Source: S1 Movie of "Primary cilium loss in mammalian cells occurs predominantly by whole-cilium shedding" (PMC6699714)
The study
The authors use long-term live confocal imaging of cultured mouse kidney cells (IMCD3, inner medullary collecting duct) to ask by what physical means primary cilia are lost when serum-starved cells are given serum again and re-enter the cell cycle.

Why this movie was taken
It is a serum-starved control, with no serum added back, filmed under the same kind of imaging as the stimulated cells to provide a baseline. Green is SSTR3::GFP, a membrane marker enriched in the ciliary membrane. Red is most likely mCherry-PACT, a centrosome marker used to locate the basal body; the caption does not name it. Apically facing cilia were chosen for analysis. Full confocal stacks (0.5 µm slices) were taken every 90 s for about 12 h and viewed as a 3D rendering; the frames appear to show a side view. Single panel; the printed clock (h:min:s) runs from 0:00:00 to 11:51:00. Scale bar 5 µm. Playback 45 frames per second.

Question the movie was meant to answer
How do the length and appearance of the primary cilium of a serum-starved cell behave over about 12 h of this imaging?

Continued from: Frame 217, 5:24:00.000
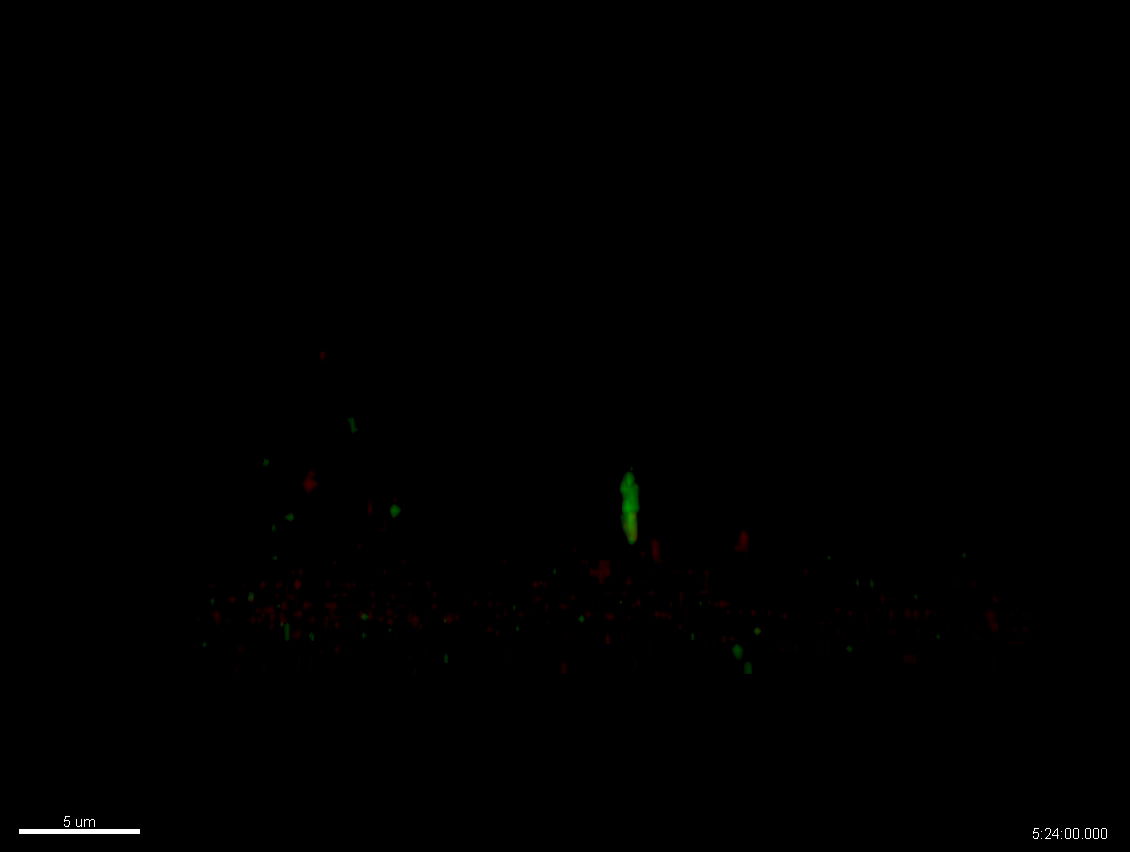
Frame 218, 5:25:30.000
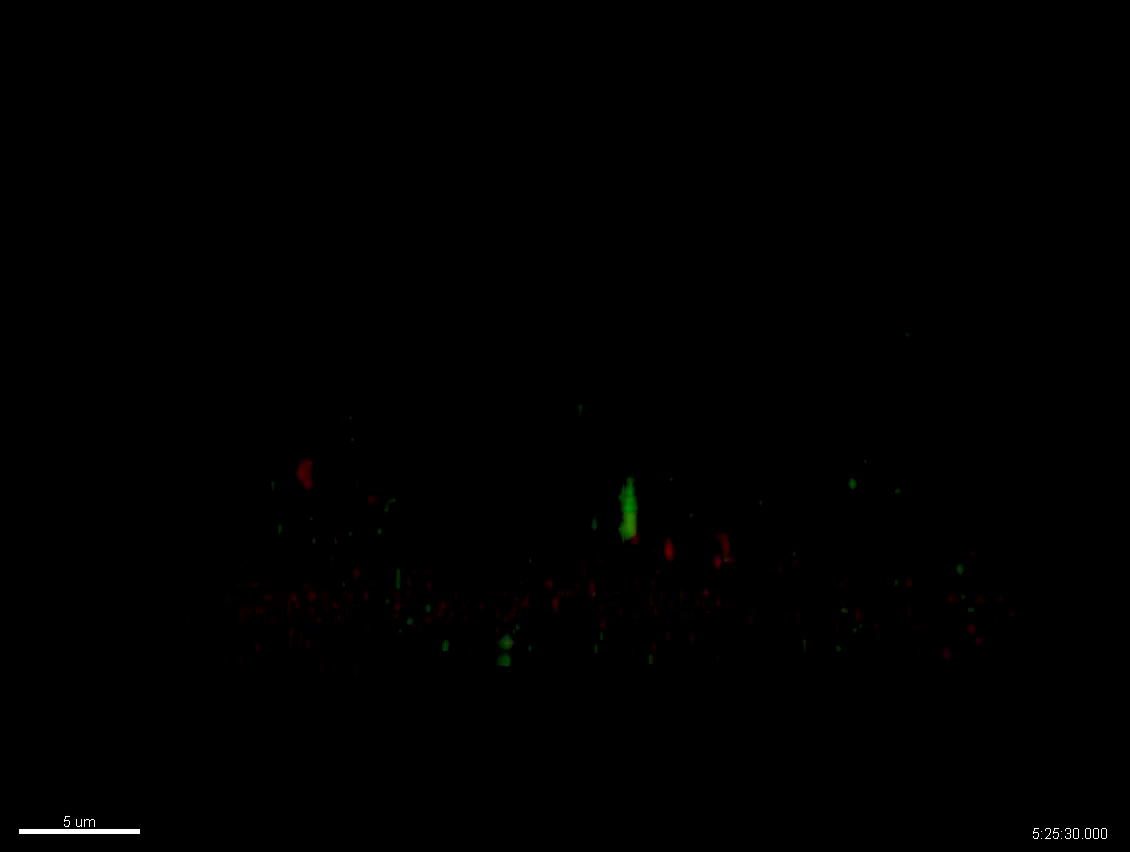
The cilium remains upright and anchored, with no clear further loss: SSTR3::GFP marks a shaft of about 2.7 µm, against roughly 3 µm 90 s ago. At the earlier apparent rate, resorption would remove only about 0.1 µm in this time. The difference is within the measurement variation, so it shows neither faster disassembly nor a pause.

The centrosomal marker again shows a small spot at the foot of the shaft, slightly to one side, though some overlap with the lower shaft remains. A basal body sitting just below the axoneme fits this better than centrosomal protein spreading up the cilium, and the tilt or blur suggested before could account for the overlap. SSTR3::GFP is still concentrated along the remaining shaft, so shortening has apparently not emptied it of receptor.

The ragged outline and scattered specks do not establish shedding: the specks change position between stacks, no sizeable piece separates from the tip, and the image remains dim and noisy.

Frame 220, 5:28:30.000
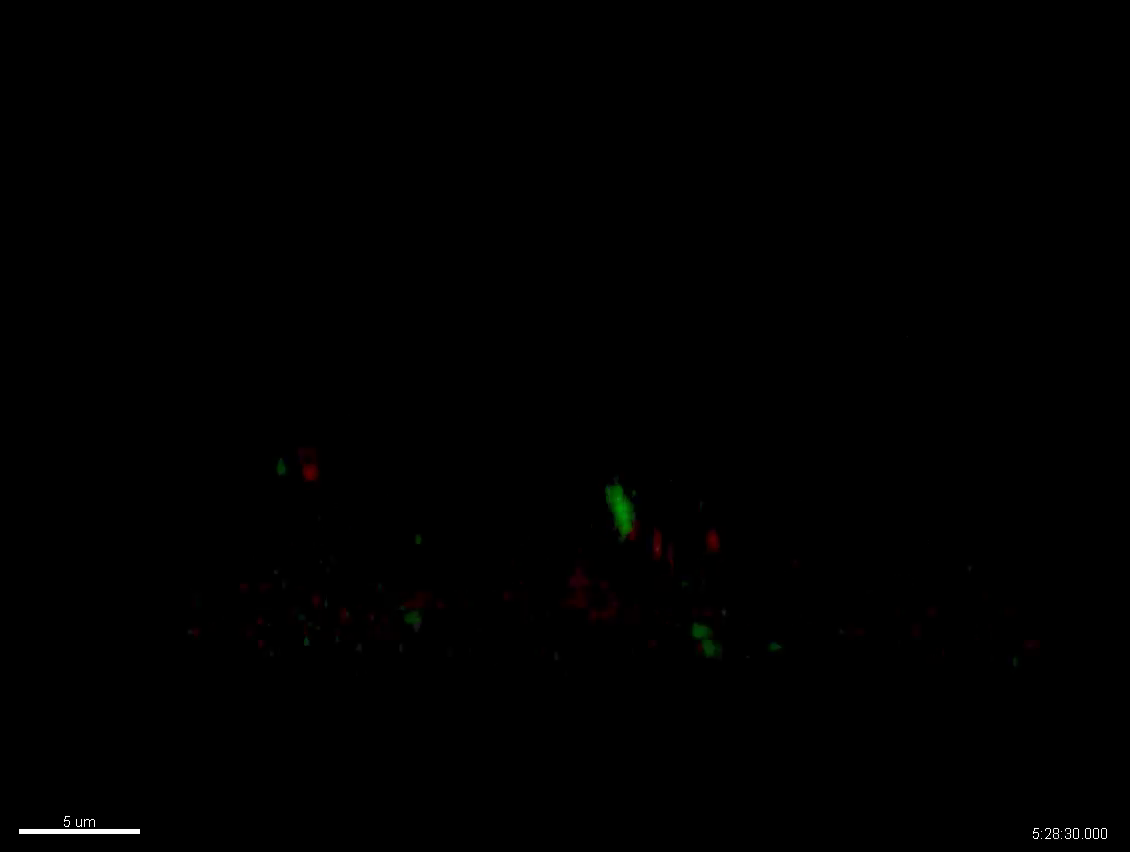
The cilium tips from upright to a lean of roughly 15 to 20 degrees over these 3 minutes, with its base almost in place, so the anchored shaft is still pivoting. SSTR3::GFP marks about 2.3 to 2.5 µm along the shaft, against 2.7 µm before. That difference is within measurement error and close to the 0.15 µm expected if resorption continues at its earlier average rate. Since 5:18:00, however, when the shaft still read about 4.2 µm, nearly 2 µm has gone in about 10 minutes. Smooth resorption could hardly do that, so tilt along the viewing axis or an outer part outside the imaged volume probably hides some of the axoneme.

As the shaft leans, the centrosomal marker separates cleanly from it and sits as a small spot beside its foot. This strengthens the view that the earlier overlap was projection or blur, with the basal body still attached. No piece leaves the tip. The receptor-positive patches low in the cell layer change between stacks and could be intracellular vesicles or noise, so they cannot be traced to retrieved ciliary membrane.

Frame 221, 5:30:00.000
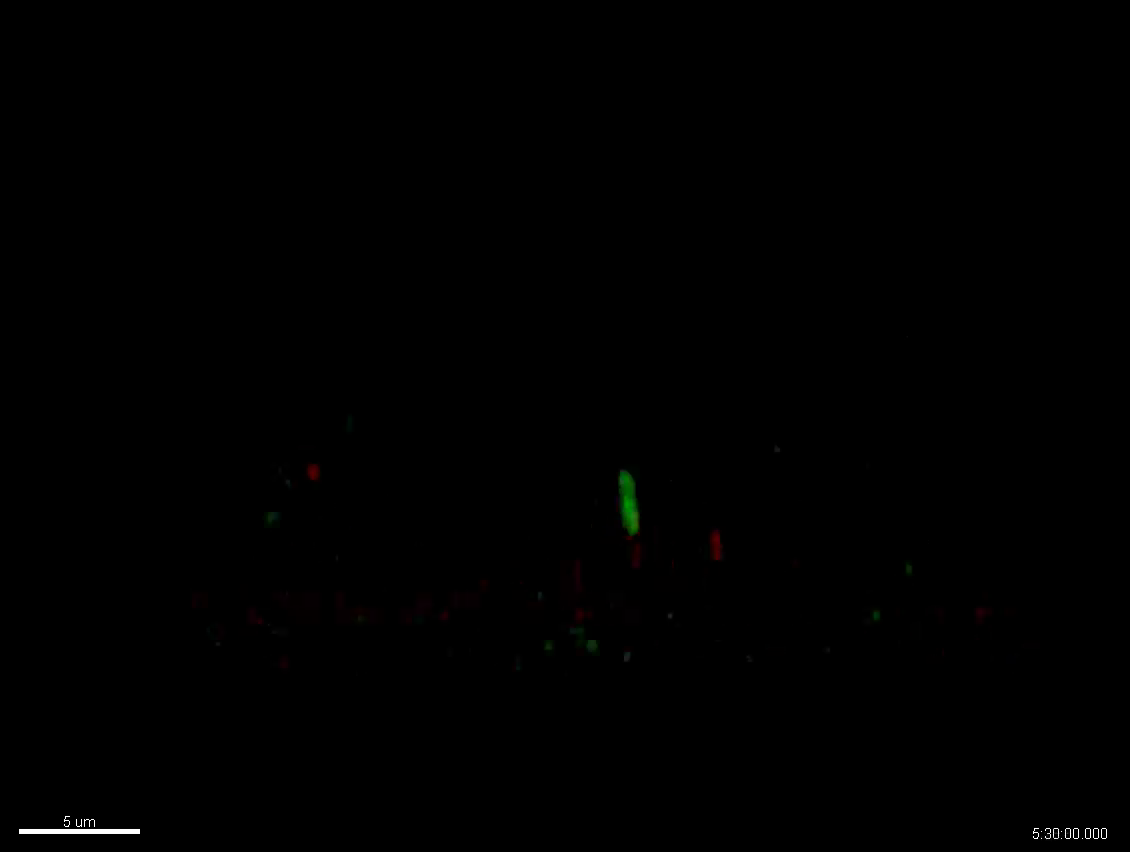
The cilium swings partway back toward upright, its lean falling from about 18 to 10 degrees, and shows no further loss: SSTR3::GFP marks about 2.7 µm of shaft, against about 2.3 µm 90 s ago. Growth of 0.4 µm in 90 s is unlikely, so the lower value at 5:28:30 probably reflected tilt or rough edges rather than continued resorption. The length now matches that at 5:25:30, which supports slowed or paused disassembly, although a few minutes cannot separate the two.

The nearest centrosomal marker is now faint and lies below the foot, almost in line with the shaft, rather than beside it. A basal body and daughter centriole seen from a changing angle could produce this, but the individual spots cannot be matched reliably between these dim stacks. The short gap above the lower spot therefore does not show that the cilium has detached. No receptor-bearing piece separates from the tip.

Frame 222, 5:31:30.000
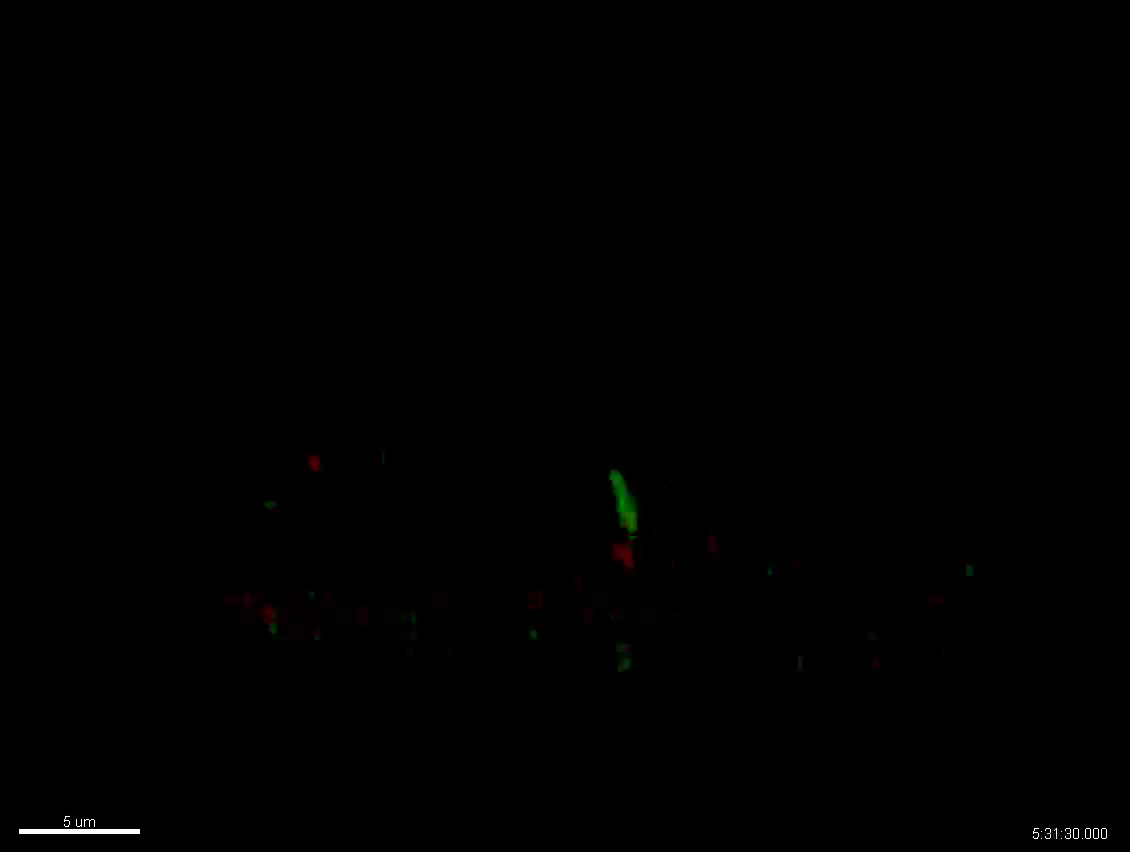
The cilium holds its length while leaning further, so these 90 s bring no measurable resorption. SSTR3::GFP still marks about 2.7 µm of shaft, matching 5:30:00 and 5:25:30, which adds modest support for slowed or paused disassembly. The lean grows from roughly 10 to 20 degrees, with the tip moving about 0.5 µm and the foot almost still, so the shortened cilium is still pivoting near its base. That is probably passive sway, perhaps with cortical jostling.

The centrosomal marker is clearer again just below the foot, as a compact patch with two lobes. A basal body with its daughter centriole would look like this, but two lobes this close in a noisy stack cannot be assigned. The patch's return suggests that the faintness 90 s earlier was a detection problem rather than loss of centrosomal protein. A thin receptor-positive sliver lies in the gap above it, which further weakens the case for detachment. No piece separates from the tip.

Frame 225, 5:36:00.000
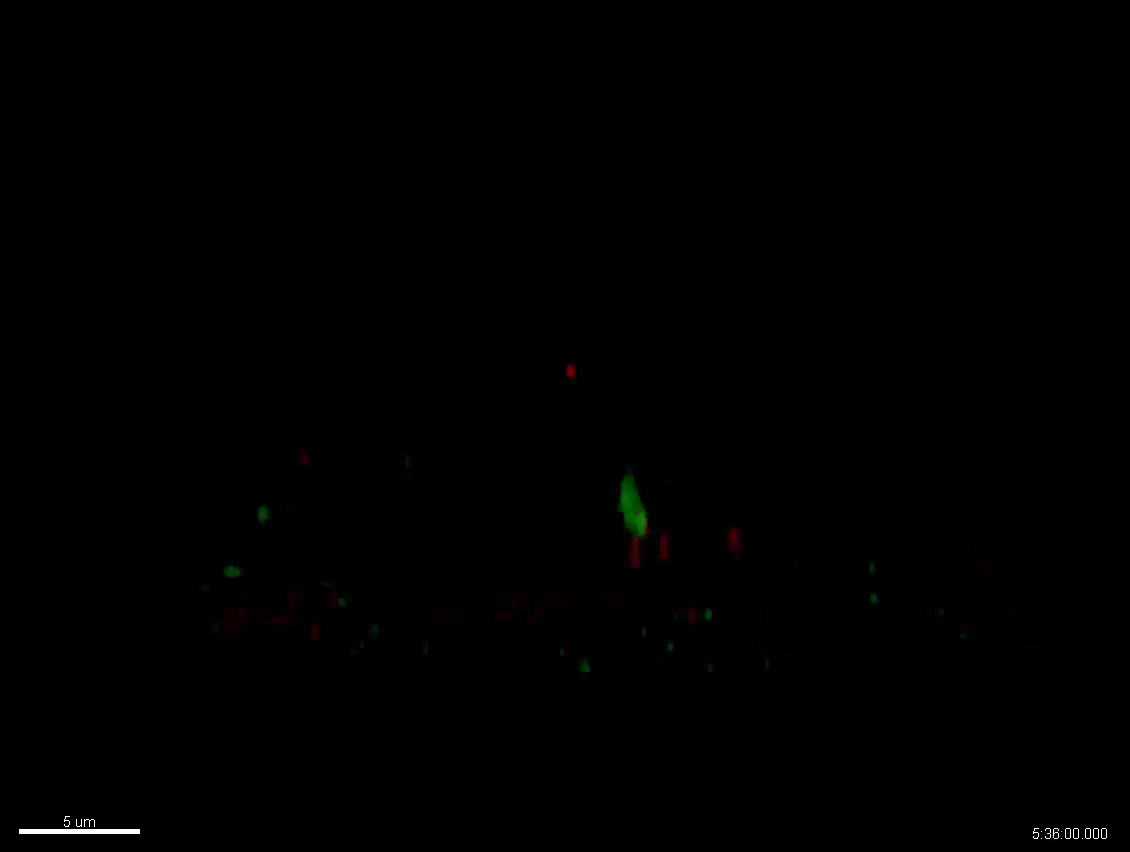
The shortened cilium swings further over and then recovers, without measurable loss: SSTR3::GFP marks about 2.5 to 2.7 µm of shaft throughout. The lean grows from about 20 to 30 degrees or more by 5:34:30, then falls to roughly 13 by 5:36:00, while the foot shifts only about 0.4 µm. A still-anchored axoneme pivoting passively fits this, and the steady length further supports slowed or paused disassembly.

The receptor-bearing shaft looks ragged at 5:34:30 and remains about 1 µm broad now, up from about 0.6 µm. Sway during stack collection probably smears it. Membrane swelling, or a tip folded alongside the shaft, is also possible, and a fold would hide length. No piece separates.

The centrosomal marker, faint at 5:34:30, now forms one spot directly under the foot and another about 1.2 µm to the side. They could be the basal body and daughter centriole, but a single noisy stack cannot show that the centrioles are separating, so it is not evidence of cell-cycle re-entry.

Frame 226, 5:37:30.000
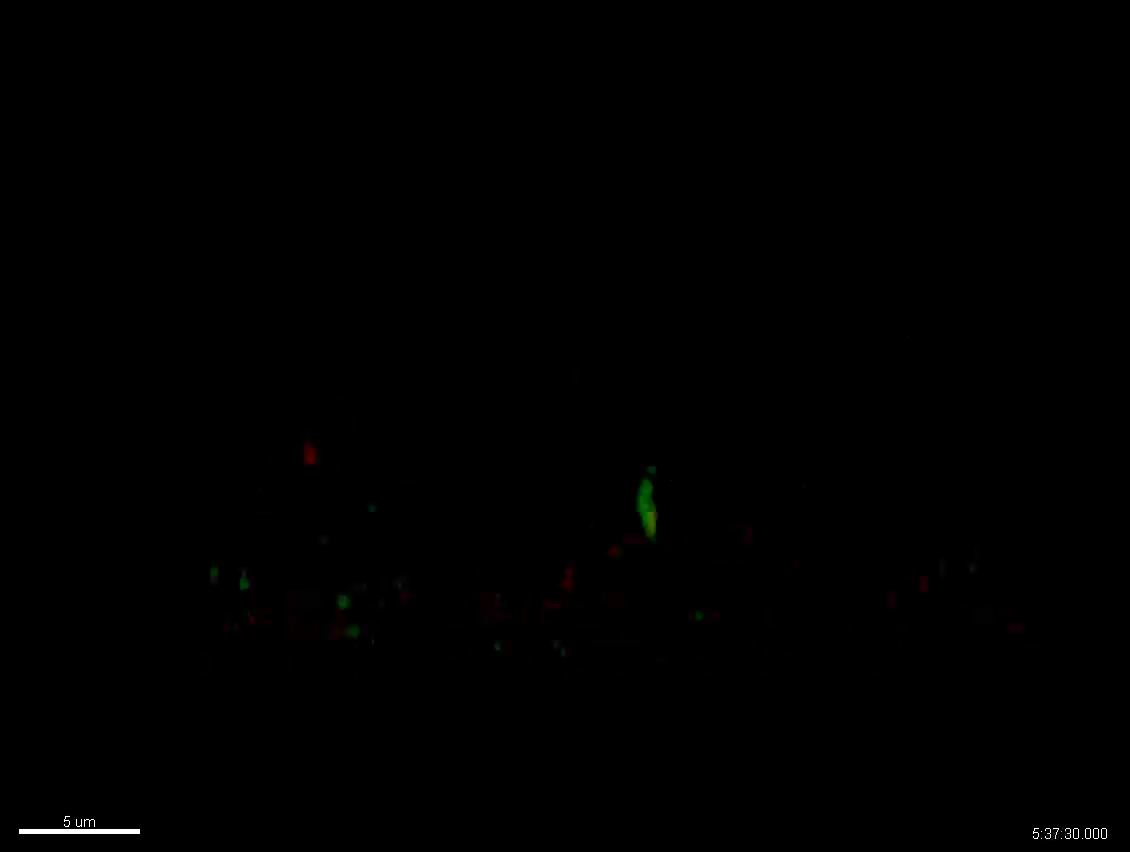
The shortened cilium keeps its length while returning nearly upright, so disassembly still looks slowed or paused. SSTR3::GFP marks about 2.6 µm of continuous shaft, as it did 90 s ago, and the lean falls from about 11 to 5 degrees. Foot and tip both shift about 0.6 µm the same way, so the cell surface or field probably moved along with some pivoting. The shaft has narrowed from about 1 to 0.7 µm, which favours sway smear over lasting membrane swelling.

A receptor-positive speck about 0.3 µm across sits just beyond the tip. It could be a released vesicle or the tip itself, but it resembles scattered noise, and the shaft below is no shorter.

The centrosomal marker now overlaps the lower 1 µm of the shaft, as at 5:24:00, and the two spots below are gone. Projection or blur remains likelier than centrosomal protein entering the cilium. Other patches trail away to the opposite side, so the earlier pair cannot be followed, which further weakens any case for centriole separation.

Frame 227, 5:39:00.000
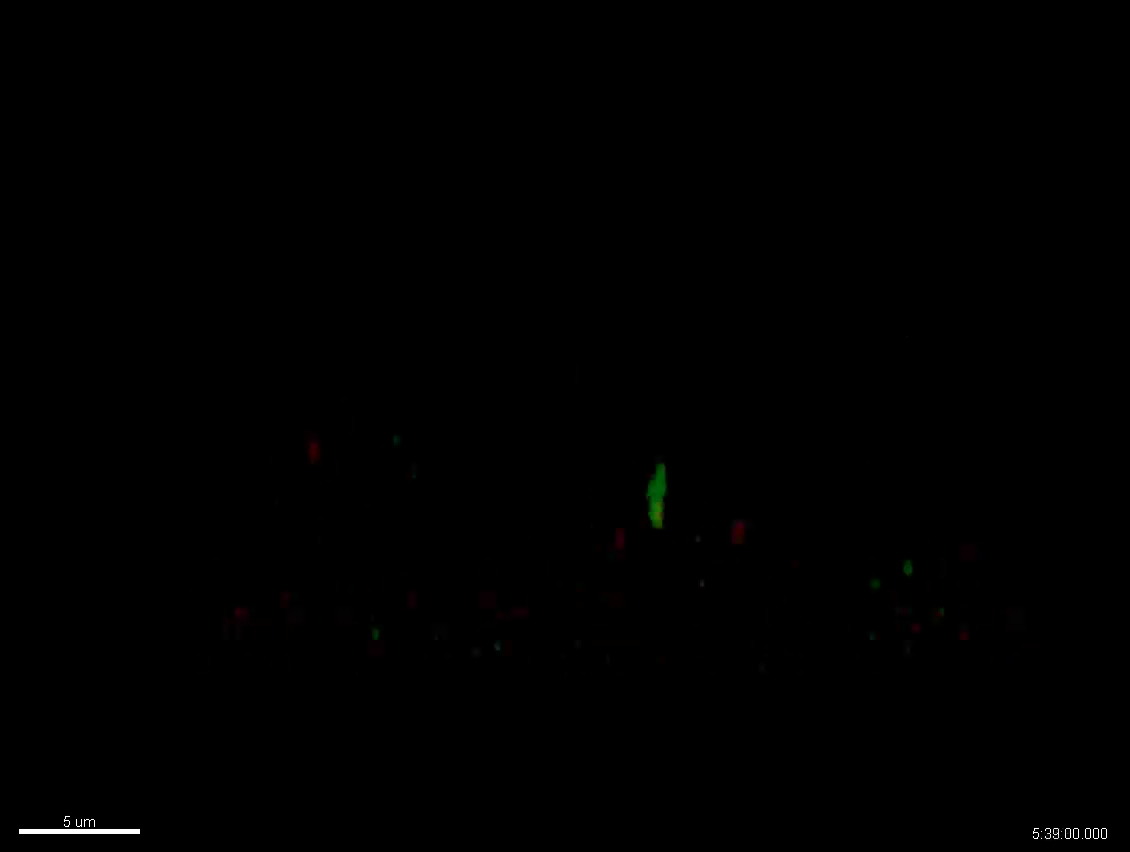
The shortened cilium keeps its length again, so disassembly still looks slowed or paused. SSTR3::GFP marks about 2.7 µm of continuous shaft, within error of 90 s ago, now almost upright. Foot and tip both rise about 0.5 µm, so the whole cilium moved, probably carried by the cell surface beneath it, though slight field drift is possible.

The receptor-positive speck beyond the tip no longer appears separately, and the shaft has moved into its former position. It could have been a swaying tip, noise or a lost vesicle, but without length loss shedding remains unsupported.

The centrosomal marker still overlaps the lower 1 µm or so of the shaft, with blur or projection the likeliest reason. A separate patch keeps about the same offset, roughly 1.6 µm to the side, and appears to rise with the foot. It could be the daughter centriole sharing the same moving surface, but two noisy stacks cannot establish that or show centriole separation.

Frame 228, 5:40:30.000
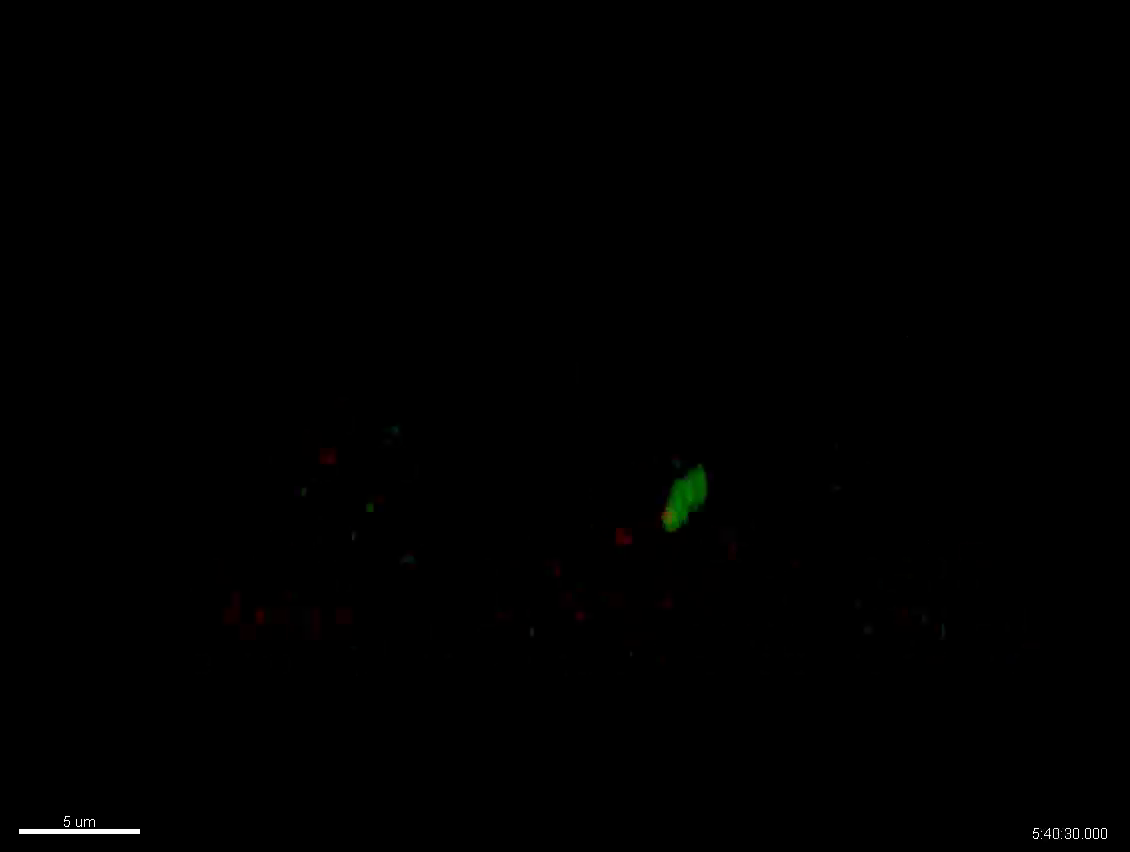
The shortened cilium tips over sharply without losing length. SSTR3::GFP marks about 3 µm of shaft, against about 2.7 µm 90 s ago, so the short reading persists without further decline, and the small difference is too slight to show regrowth. The lean grows from nearly upright to about 30 degrees, as expected of a flexible, anchored cilium swaying passively.

The foot shifts about 0.6 µm sideways and does not rise. The centrosomal-marker patches move sideways by different small amounts, so this step does not settle whether the cell surface or the whole field moved.

The shaft broadens from roughly 0.6 to 1 µm and looks ridged, which sway between slices explains better than membrane swelling. A fold remains possible. The centrosomal marker is now confined to one side of the foot, consistent with an attached basal body. The neighbouring patch stays within 2 µm, giving no clear sign of centriole separation.

